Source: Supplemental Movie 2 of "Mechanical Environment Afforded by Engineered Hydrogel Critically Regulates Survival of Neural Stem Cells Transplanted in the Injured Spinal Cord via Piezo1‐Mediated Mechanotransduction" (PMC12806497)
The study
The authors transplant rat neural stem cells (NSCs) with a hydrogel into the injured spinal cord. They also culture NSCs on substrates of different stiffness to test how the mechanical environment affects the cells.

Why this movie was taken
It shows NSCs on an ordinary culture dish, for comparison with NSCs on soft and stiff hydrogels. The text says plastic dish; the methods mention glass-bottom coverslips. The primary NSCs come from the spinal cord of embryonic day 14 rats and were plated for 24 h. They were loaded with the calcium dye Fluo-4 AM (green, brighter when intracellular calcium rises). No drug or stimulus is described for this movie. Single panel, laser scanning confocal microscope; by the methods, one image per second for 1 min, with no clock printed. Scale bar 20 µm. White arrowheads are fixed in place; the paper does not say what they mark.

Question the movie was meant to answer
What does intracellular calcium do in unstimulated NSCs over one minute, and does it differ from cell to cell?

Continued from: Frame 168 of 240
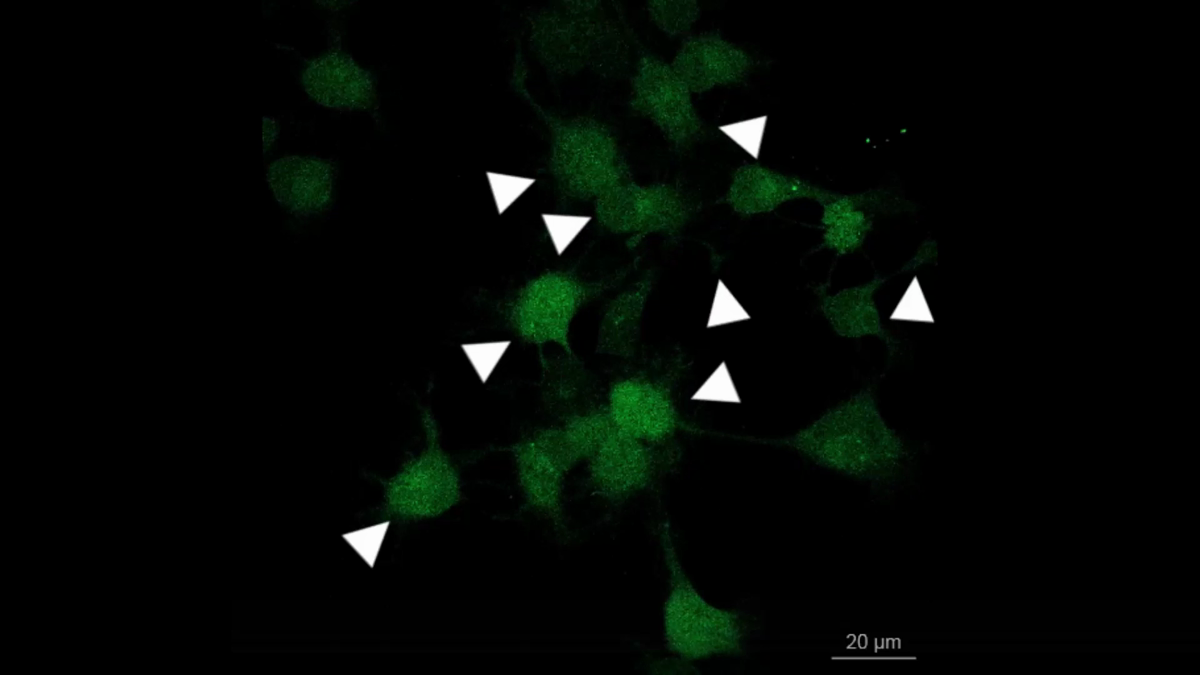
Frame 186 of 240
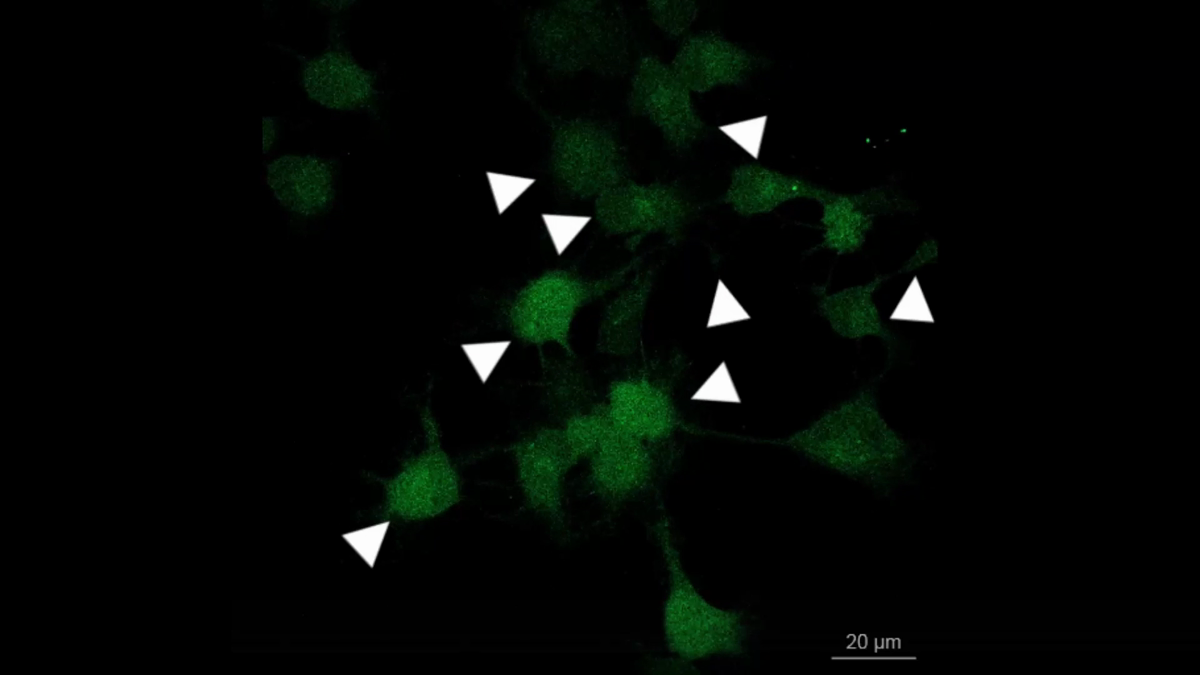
Two touching cells of the cluster now raise their calcium together. The small soma beside the cluster cell and the soma below it brighten further in the first new scan, to about a third or more above their level three scans earlier, and then stay raised while quiet cells keep dimming. Gap-junction coupling or a shared trigger could align them, though they might also be lobes of one cell. The cluster cell drifts down only about as fast as the quiet cells, so it keeps an elevated calcium level.

The large round cell finishes its recovery, its Fluo-4 signal falling until it is among the dimmer somata, and its upper process fades almost from view. From its peak this took about ten scans (ten seconds at the stated rate): roughly five with its calcium held up, then five of falling. The neighbour stayed at its peak for one scan and the cluster cell for two. Store release or channel entry that continues and then tapers off, rather than shutting abruptly, could explain the difference better than slow pumping alone.

The neighbour stays low, without refiring; its middle patch persists, so it is more likely a fixed dye-rich or thicker region than ongoing release. The diagonal process of the formerly brightest soma fluctuates slightly with no lasting change.

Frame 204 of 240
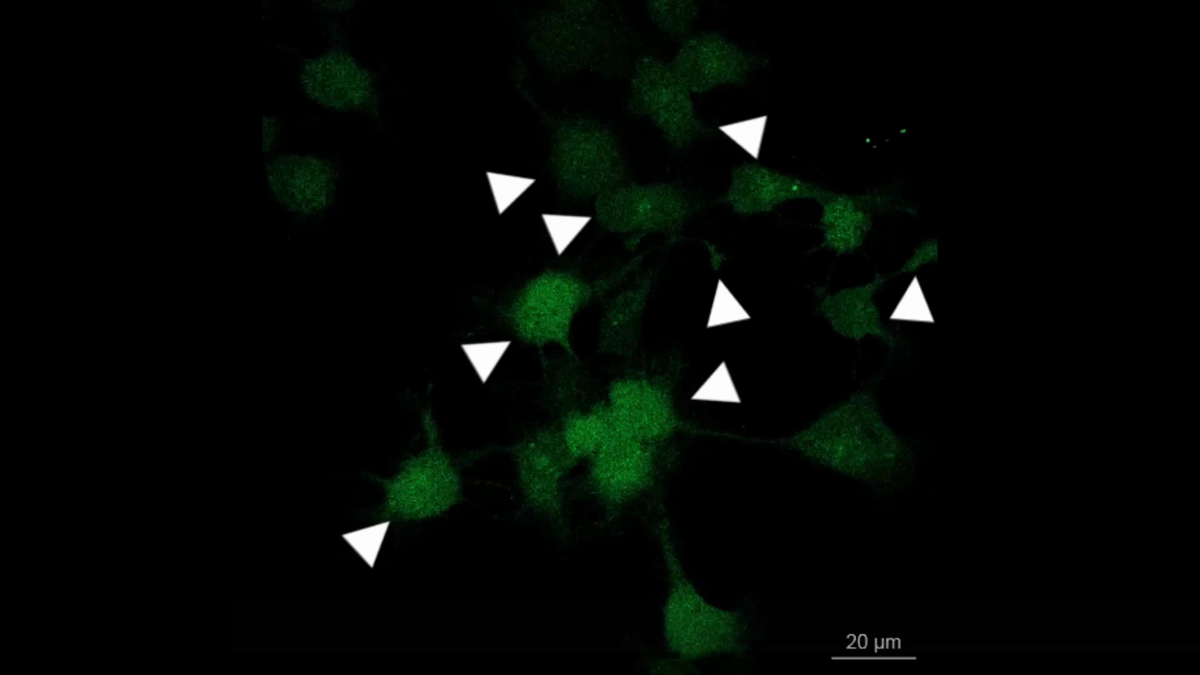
Calcium now rises in two small parts of the network and again in two touching cells of the cluster. A tapered process or small cell body at the field's edge brightens more than fourfold in one scan, loses about two thirds of that in the next, then fades on, while the soma nearest it stays dim. Brief local channel entry or store release could explain this.

The small soma beside the cluster cell and the soma below it, already raised, climb further over the last two scans (two seconds at the stated rate), the second soma by about a third. The cluster cell, which fired long before, only drifts down, and the soma at the cluster's far side stays low. Rising together twice makes a shared trigger or gap-junction coupling more likely than a single coincidence, although they could still be lobes of one cell. Other progenitors differ here: subventricular neurospheres pass dye between cells (PMC4602088), whereas proliferating hippocampal progenitors did not (PMC2655299). My earlier evidence against spread through contacts therefore may not hold for every pair.

The tip of the curved central process brightens about fourfold in the last scan while much of its length stays faint, suggesting local calcium entry, though the thin tip could also have moved into focus.

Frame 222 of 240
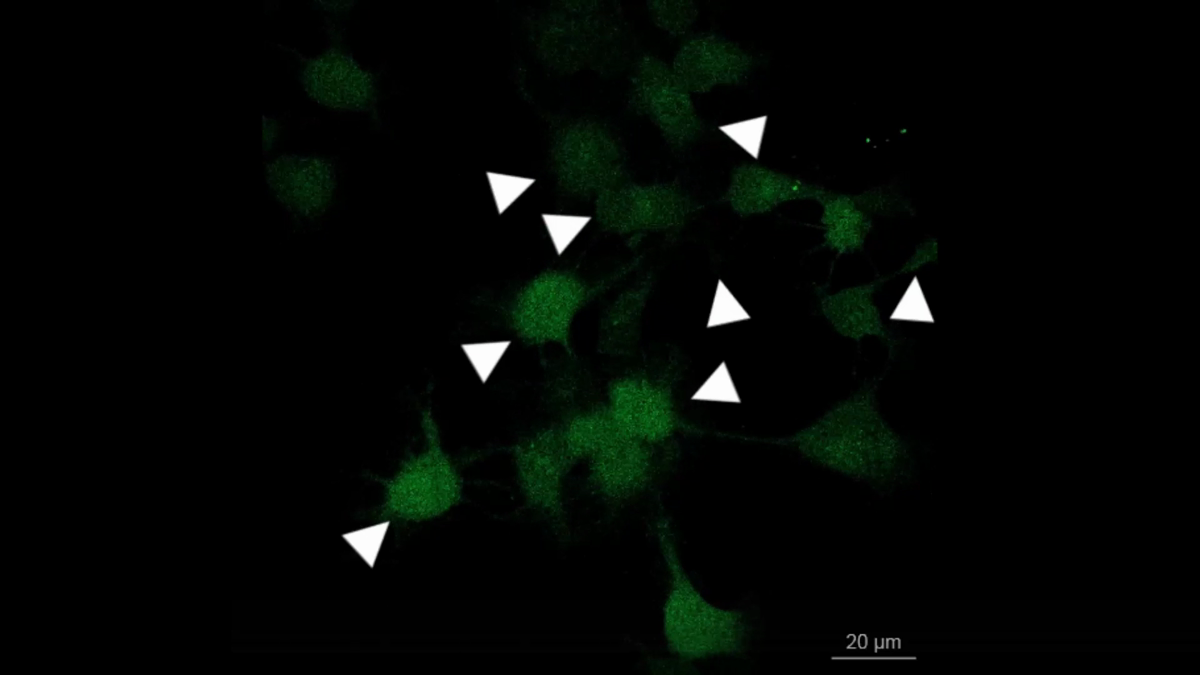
The two touching cluster cells now clear their calcium on separate schedules. The lower soma loses about a fifth of its Fluo-4 signal, most of its latest rise, in the first scan. The small soma beside it stays high for that scan (one second at the stated rate) and falls by about a quarter in the next, and both then fade slowly. Their supply probably shut off at different times, or one cell pumps faster. This makes two lobes of one cell less likely than my last note allowed, and argues against coupling tight enough to equalize their calcium. A shared trigger or weak gap-junction coupling remains possible.

The older cluster cell brightens by about an eighth for one scan as the lower soma falls, then settles back, a small bump like its earlier ones rather than a refiring.

The tip of the curved central process fades almost from view within about two scans while nearby somata stay similar. This fits a brief local calcium rise, though the thin process could also have left focus. In the last scan, the soma beyond the cluster's far side brightens by about a tenth. The quiet cells show no rises, so no wave follows the cluster's events.

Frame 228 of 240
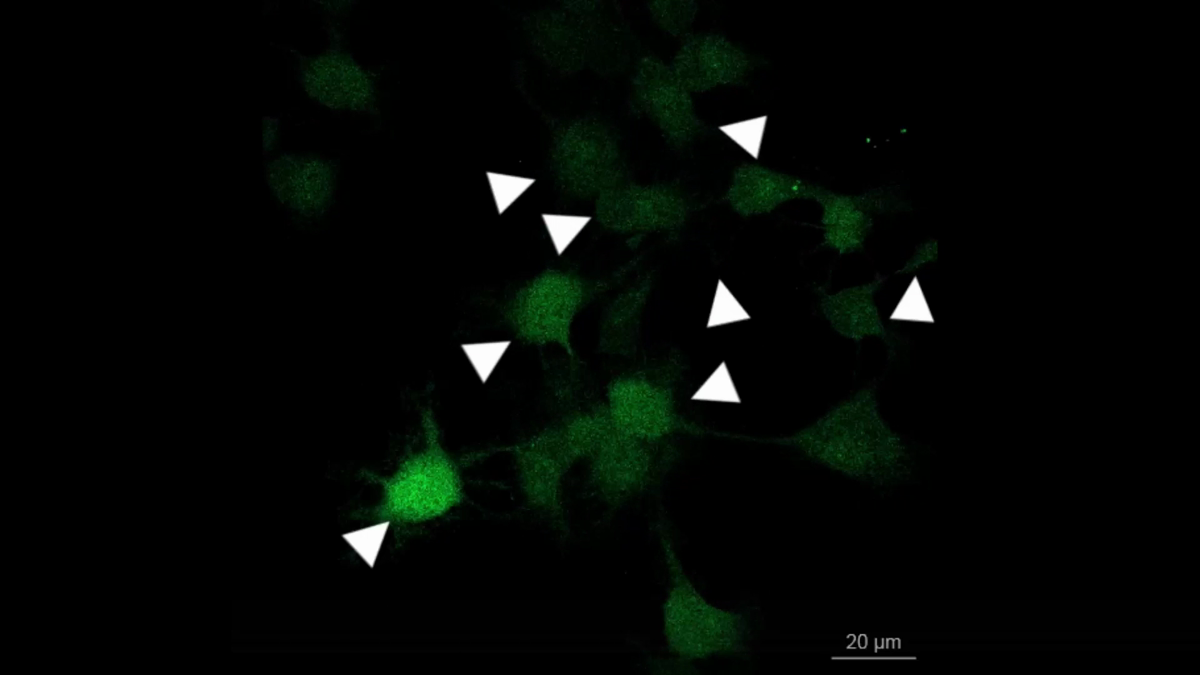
A new cell fires its own transient: the soma beyond the cluster's far side, with fine processes toward it, nearly doubles its Fluo-4 signal to the strongest in the field within a single scan (one second at the stated rate). At most a tenth of extra signal, one scan earlier, precedes the jump, so, as in the earlier abrupt events, rapid channel entry or synchronized store release would fit.

The short protrusions around this soma brighten strongly in the same scan, and the process toward the cluster also stands out more, so calcium probably rises there too. The sampling cannot show whether it began in the soma or the processes.

The nearest cluster soma does not rise, and the two touching cluster cells dim by about a fifth to a quarter as they continue clearing calcium. Their latest rise began about five scans earlier, so a slow signal from them cannot be excluded, but no wave visibly links the events. The quiet cells only continue their slow dimming, supporting a cell-specific response.

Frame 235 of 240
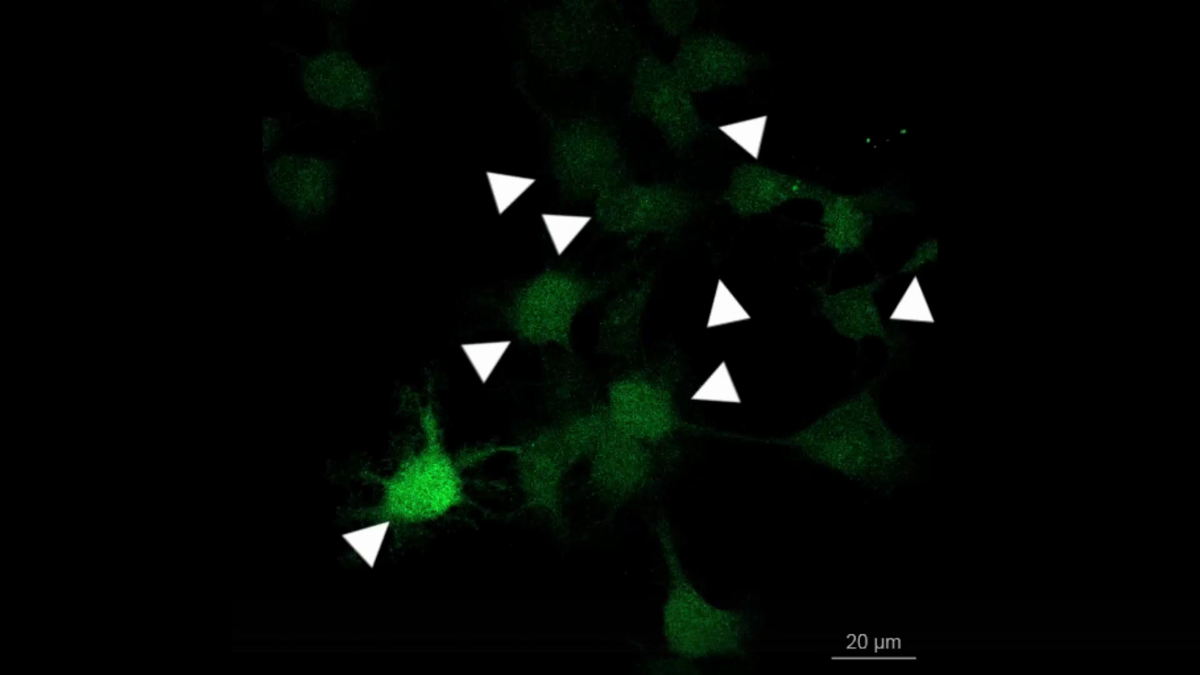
The cell beyond the cluster's far side holds its calcium rise, which now shows more strongly in its longer processes. Its soma gains slightly in the one new scan, while the upper process and the process reaching toward the cluster each roughly double. This follows the soma's jump by one scan (one second at the stated rate). The short branched protrusions, which lit up mostly with the soma, gain little more. The order would fit calcium spreading outward from the soma, or later channel entry or store release in the long processes. Processes of other cells change little in this scan, so a general focus shift is not an obvious cause, although a local one cannot be ruled out.

The process ends at the nearest cluster soma, yet that soma does not brighten, so the signal has not visibly crossed there. The formerly brightest soma dims slightly, and most other cells hold steady or dim a little. The firing cell has not begun clearing its calcium, so supply is still keeping up with removal.

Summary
These neural stem cells keep cytosolic calcium low with SERCA and plasma-membrane pumps. Without a described stimulus, individual cells interrupt that state with transients, probably through channel entry or store release. The first 90 frames are a title card; the cells appear in 25 scans, about 25 s at one per second, or 2.4 s per scan if they fill the stated minute. I count seconds from the first scan at the stated rate. The initially brightest soma lost a third of its signal by 2 s, then partly recovered by 4 s. The large round soma and elongated cell peaked together at 5 s; the round soma then held its calcium until about 10 s and recovered by about 15 s. One cluster cell fired at 6 s, stayed high for two scans, and kept a partial elevation. The soma touching the round cell peaked at 10 s and cleared by 13 s. Two touching cluster cells rose together at 13–14 s and again at 18–19 s, then cleared separately. A process or small cell at the field's edge flashed at 17 s. A cell beyond the cluster jumped at 23 s and was still high at the end. The lowest cell peaked at about 1, 5 and 9 s. Quiet cells dimmed smoothly, most to about half, without blurring, so bleaching or dye loss probably underlies the slow declines.

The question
Intracellular calcium fluctuates in these unstimulated cells, and it differs from cell to cell. Seven somata show clear rises at different times and with different durations, two more fluctuate, and about eleven only dim. Frames 108–126 show the first pair and the cluster cell, 144–168 the soma touching the round cell, 162–222 the touching pair, and 222–235 the last cell. The eight arrowheads each point at a site that changes, so they probably mark responders. No wave crosses the group, although two pairs rise almost together. The movie answers clearly that cells differ, but only partly what calcium does: it shows 25 scans, their true spacing is uncertain, slow sampling blurs onsets, Fluo-4 gives no absolute concentration, and the source of calcium is untested. It cannot by itself show an effect of stiffness.

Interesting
1. Time courses vary: one or two scans of high signal in two somata, about ten scans from peak to recovery in the round one, and repeated peaks four scans apart in the lowest one. This could reflect different calcium sources, pumps or differentiation states. Confidence is high that time courses differ, moderate for the rhythm, low on the cause. Test with faster, longer ratiometric imaging, thapsigargin or calcium-free medium, then staining the same cells for nestin and βIII-tubulin.

2. Two pairs rise almost together, the touching cluster pair twice, yet that pair recovers separately. Weak gap-junction coupling or a shared signal is possible, but so is coincidence; dye coupling is found in some cultured progenitors (PMC4602088) but not others (PMC2655299). Confidence is low to moderate. Test with carbenoxolone, apyrase, dye transfer, and shuffled event times across many fields.

3. Fine processes change signal with, or apart from, their somata: the curved process's tip flashes at 19 s, and the last cell's long processes brighten one scan after its soma. Adhesive processes might admit calcium locally, perhaps through Piezo1, whose flickers in other cells cluster near force-producing adhesions (PMC6685976). Confidence is moderate for local signals, low for Piezo1, because thin processes can leave focus. Test with fast volumetric imaging, a membrane reference dye and Piezo1 knockdown.

